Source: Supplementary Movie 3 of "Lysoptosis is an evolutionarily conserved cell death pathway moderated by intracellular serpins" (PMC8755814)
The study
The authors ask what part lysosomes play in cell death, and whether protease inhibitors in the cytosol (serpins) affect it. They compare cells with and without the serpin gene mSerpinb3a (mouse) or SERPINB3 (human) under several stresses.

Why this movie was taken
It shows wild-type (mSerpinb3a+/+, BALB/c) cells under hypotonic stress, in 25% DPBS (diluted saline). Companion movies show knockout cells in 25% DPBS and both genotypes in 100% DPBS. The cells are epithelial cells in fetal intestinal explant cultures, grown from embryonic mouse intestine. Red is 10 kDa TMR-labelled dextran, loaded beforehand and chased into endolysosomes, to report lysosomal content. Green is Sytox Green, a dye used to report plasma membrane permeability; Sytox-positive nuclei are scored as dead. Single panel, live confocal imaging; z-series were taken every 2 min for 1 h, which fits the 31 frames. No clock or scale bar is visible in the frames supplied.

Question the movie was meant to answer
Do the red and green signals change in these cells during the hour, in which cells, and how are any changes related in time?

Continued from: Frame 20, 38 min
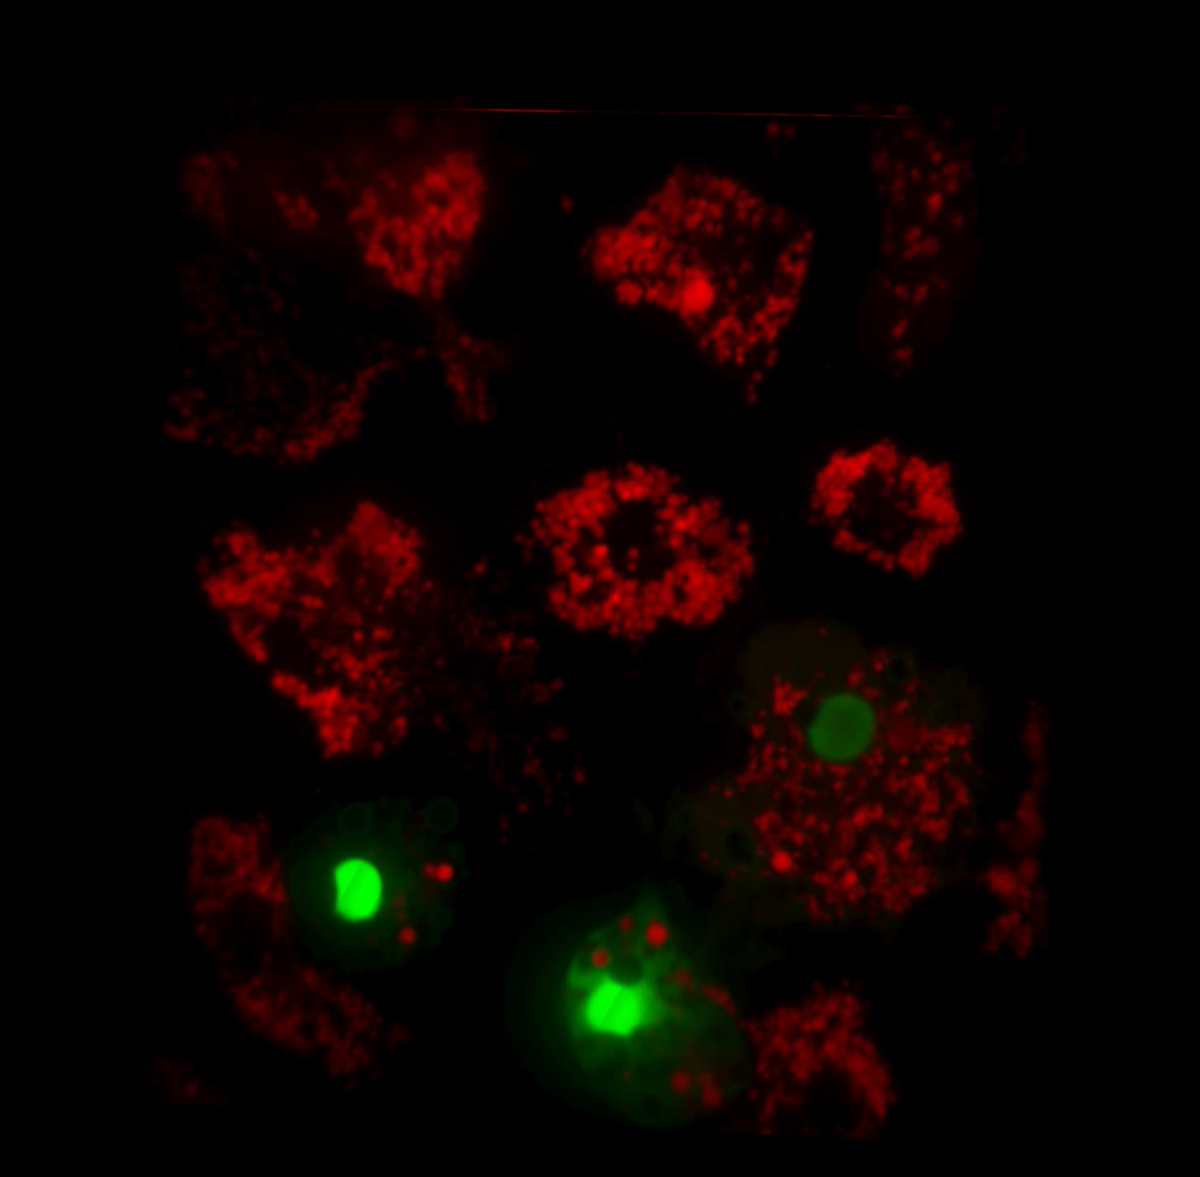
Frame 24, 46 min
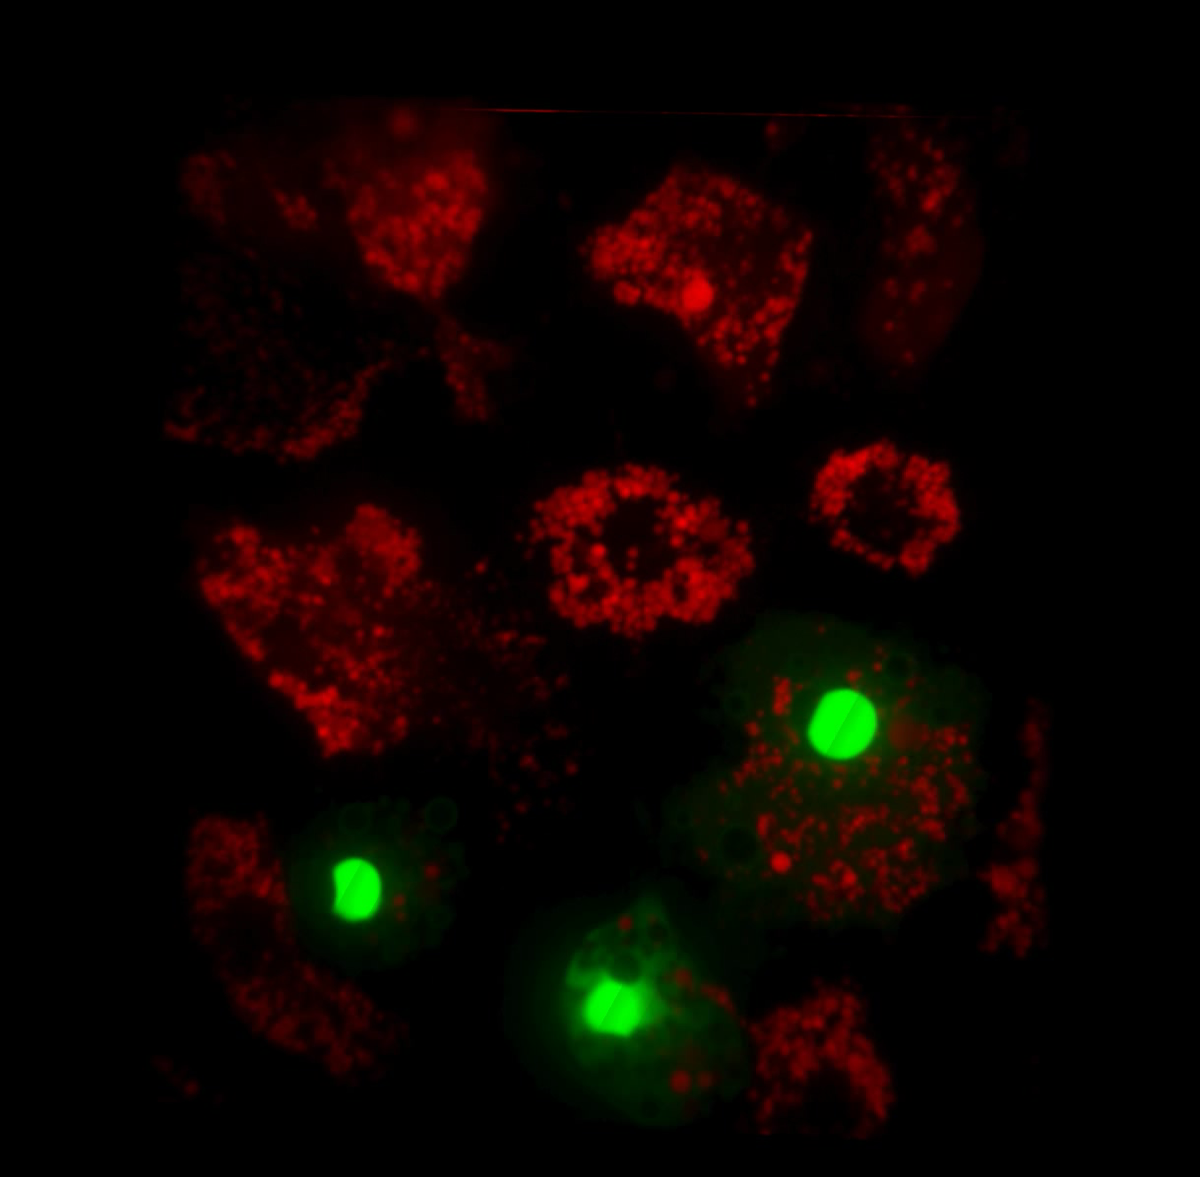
The lower-right cell now loses its permeability barrier fully. Its nuclear Sytox, which crept up for four minutes, climbs steeply from 38 to 42 minutes and then stays near display saturation, while the dextran that had entered the nucleus drains away in the same four minutes. Such acceleration suggests that a small breach widened enough to pass 10 kDa dextran. Its cytoplasm likewise shifts from mixed dextran haze to Sytox, as free dextran washes out and dye probably binds RNA. The nucleus stays round and unfragmented, favouring lytic death over classical apoptosis. Most of its roughly 60 resolvable puncta persist but look smaller and dimmer, so many lysosomes outlast the plasma membrane.

In the bottom cell, several bright vesicles dim or disappear by 40 minutes, and the lower-left cell's brightest remaining vesicles dim by 42.

Leakage behind an intact plasma membrane also widens. Diffuse dextran keeps rising in the upper-left and upper-right cells, filling the latter's body between its puncta while Sytox stays out. The left cell begins to fill from about 42 minutes and the upper-middle cell from about 44, when two faint round dextran-containing bodies, perhaps blebs, appear beside it. The central ring-shaped cell and its right-hand neighbour still hold their dextran.

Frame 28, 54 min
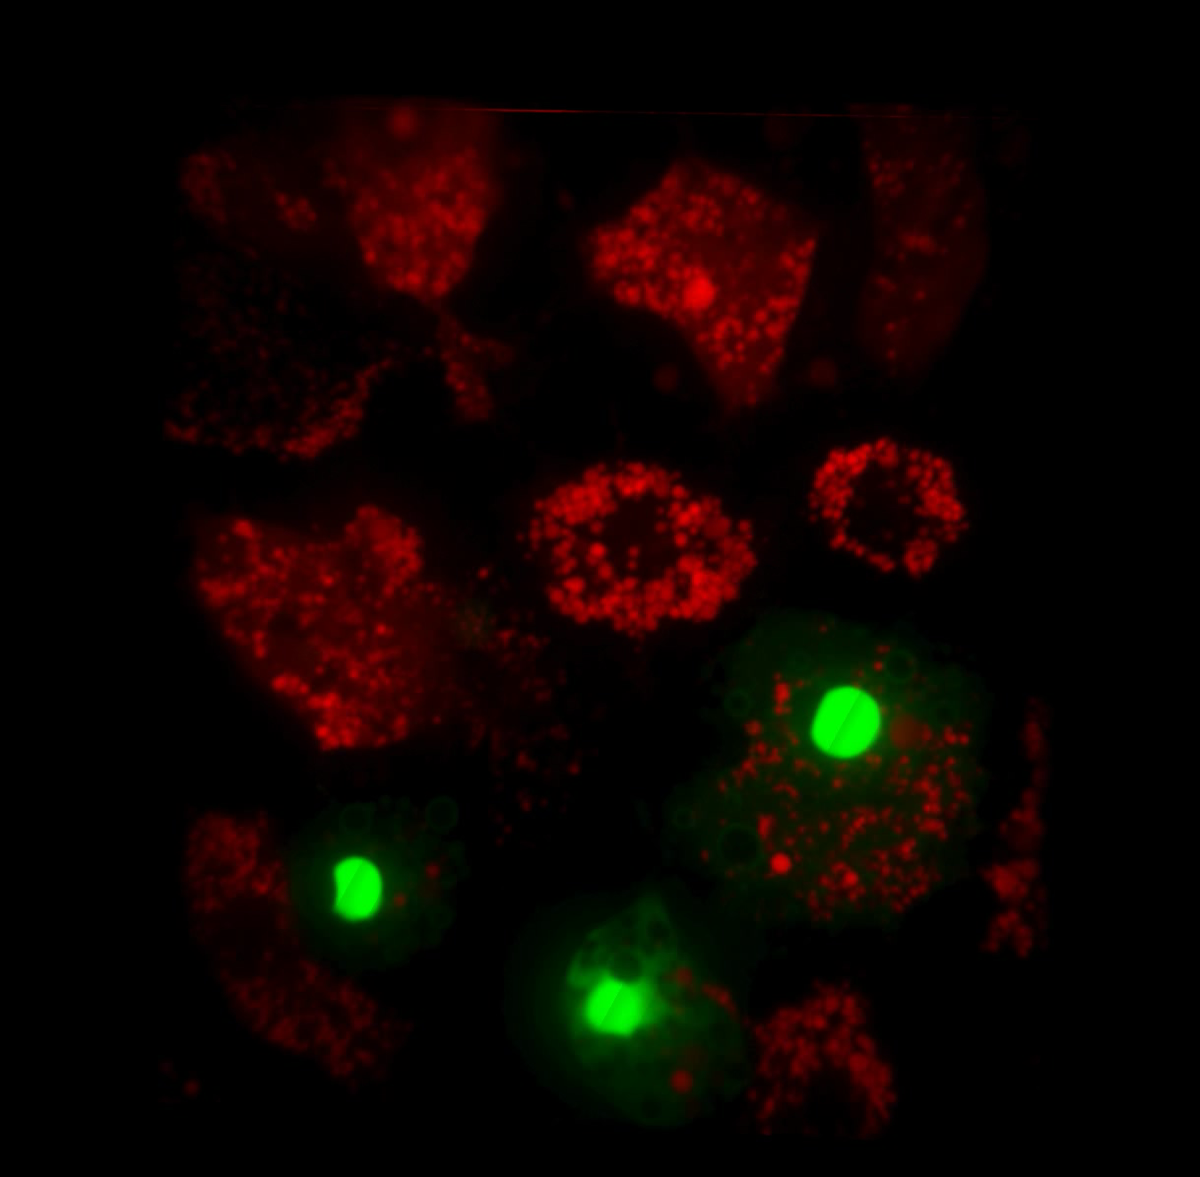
Lysosomal leakage deepens in cells whose plasma membranes mostly still hold. In the upper-middle cell, diffuse dextran rises steadily between the puncta and fills the tapered lower end by 54 minutes. The puncta stay resolved and the haze stops at the cell edge, so focus blur is an unlikely cause, and the plasma membrane is probably retaining the freed dextran. The round bodies beside this cell brighten along with its haze, as expected if they are blebs filled from the same cytosol. The left cell's body fills similarly, while the upper-right cell's haze persists as its puncta dim and fewer remain distinct, consistent with emptying lysosomes.

At 52 minutes a weak, round Sytox patch appears beside the left cell's dextran-filled body, among the sparse endolysosomes, and persists at 54. It may be the nucleus of a sparse neighbour, a fourth plasma membrane starting to fail. A second, barely detectable Sytox spot appears in the left cell's own dark nuclear area at 54 minutes, after about 12 minutes of dextran leakage.

The central ring-shaped cell also begins to leak, its nuclear area slowly gaining dextran from about 48 minutes; the right-hand one stays confined. Among the dead cells, the bottom one loses further vesicles, whereas many lysosomes in the lower-right one still hold dextran, so plasma membrane rupture does not promptly empty them all.

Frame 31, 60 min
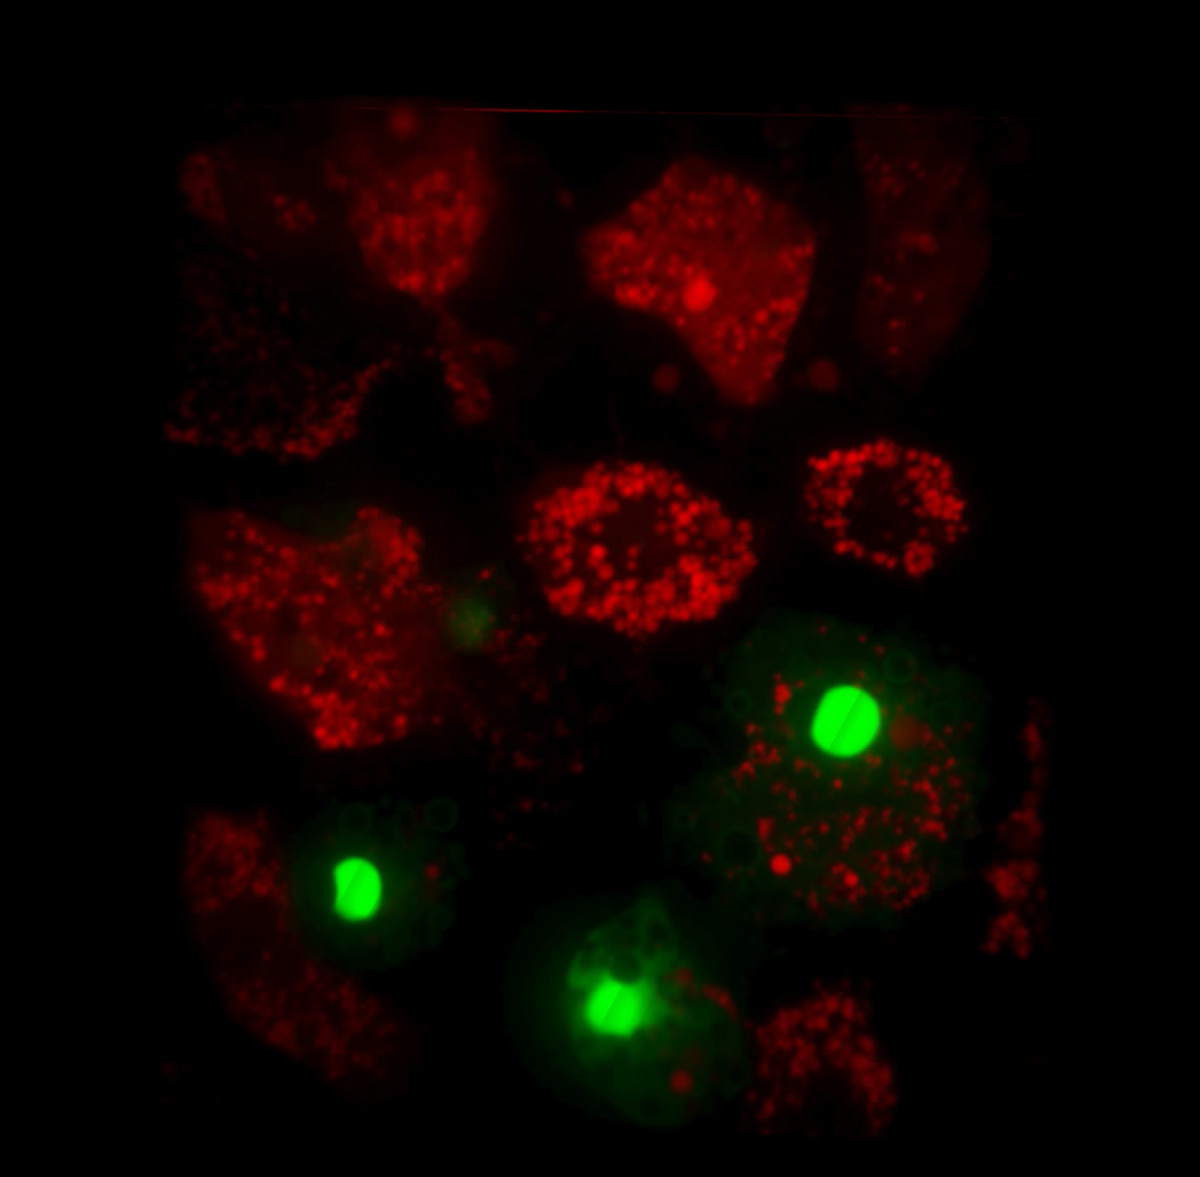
Cytosolic leakage of lysosomal dextran is now most advanced in the upper-middle cell, whose plasma membrane admits almost no Sytox. Diffuse dextran brightens through its body from 54 to 60 minutes while many puncta fade into it, so dextran is probably moving from lysosomes into cytosol that still retains it. A very faint Sytox spot inside this cell from 56 minutes may mark the first dye reaching its nucleus. The lower-left crescent-shaped cell also gains a weak haze over its nuclear area, though focus may contribute there.

The left cell's barrier is failing too. Its nuclear Sytox spot strengthens slowly to 60 minutes, and weak Sytox appears along its notched upper edge at 58. The round patch beside it, probably a sparse neighbour's nucleus, strengthens faster. None is yet as strongly stained as the three dead nuclei, so death is not confirmed.

The central ring-shaped cell is now leaking clearly, with dextran over its nuclear area at more than twice the level of 46 minutes, while the right-hand one stays punctate. By the hour, three nuclei are strongly Sytox-positive, and in each diffuse dextran was present before Sytox, by only about 2 minutes in the third. Leakage therefore precedes rupture wherever the order can be read, but causation, cathepsin release and Serpinb3a's effect need other evidence, including the knockout comparison.

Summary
These intestinal epithelial cells face osmotic water entry that loads both their plasma membranes and their lysosomes, and the two barriers fail at different times in different cells. Until about 20 minutes most cells kept dextran in endolysosomes and excluded Sytox, probably helped by osmolyte release. Two cells, the bottom and lower-left, already carried diffuse dextran at 0 minutes. Their nuclei took up Sytox from 20 to 24 minutes, their dextran haze was lost, and many remaining vesicles followed. The large lower-right cell leaked dextran into its nucleus at 32 minutes and admitted Sytox from 34, steeply between 38 and 42. Dextran spread through the upper-left and upper-right cells from 32 to 34 minutes, the left and upper-middle cells from 42 to 44, and the central ring-shaped cell from about 48. Weak Sytox entered a patch beside the left cell at 52 minutes and the left cell's own nuclear area at 54. The right-hand ring-shaped cell stayed punctate throughout.

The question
Both signals change. Dextran moves from puncta to a diffuse pool in at least eight cells, and three nuclei become strongly Sytox-positive. In the bottom and lower-left cells, diffuse dextran precedes Sytox (0 against 20 to 24 minutes), although its onset predates recording. The lower-right cell shows the full sequence from intact lysosomes through leakage to Sytox, with a lead of only about 2 minutes. The left cell shows it more slowly, with weak Sytox some 12 minutes after dextran begins to spread. The upper-left and upper-right cells show diffuse dextran for about 25 minutes without nuclear Sytox, so lysosomal leakage can long precede rupture, but their fate is unknown. Diffuse dextran alone does not prove osmotic damage: in the companion wild-type movie in 100% DPBS, some nuclei also slowly gain dextran signal, yet none becomes Sytox-positive. The knockout field in 25% DPBS has more strongly Sytox-positive nuclei at 60 minutes than the three here, but with one field each, Serpinb3a's role and causation cannot be judged.

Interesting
First, the bottom cell, among the first to die, held the largest round dextran vesicles. Tense lysosomes may rupture more easily, since isolated ones burst in water [PMC9559593], or this cell may already have been damaged. Confidence is low: the third cell to die held mostly small puncta. In the same review osmotic swelling raises membrane tension whereas fusion lowers it, so enlarging lysosomes both by osmotic loading and by a PIKfyve inhibitor before stress, then tracking leakage, would test size against tension.

Second, lysosomes survive cell death unequally. The lower-right cell keeps more than 50 dextran puncta at 60 minutes, about 20 minutes after its rupture and close to its starting number, while the bottom cell falls from about 22 to 4. Size, or differing Ca2+ entry and repair, could explain it. I am fairly sure of the difference, not of its cause. Galectin-3 and ESCRT reporters, with Ca2+ chelation, could separate these.

Third, round dextran-containing bodies appear beside the upper-middle cell at 44 minutes, just as its cytosol starts to fill, and brighten with it. They may be blebs filled with leaked cytosolic dextran, showing cortical detachment before rupture. Confidence is moderate. A membrane marker with an actin reporter would test continuity with the cell.

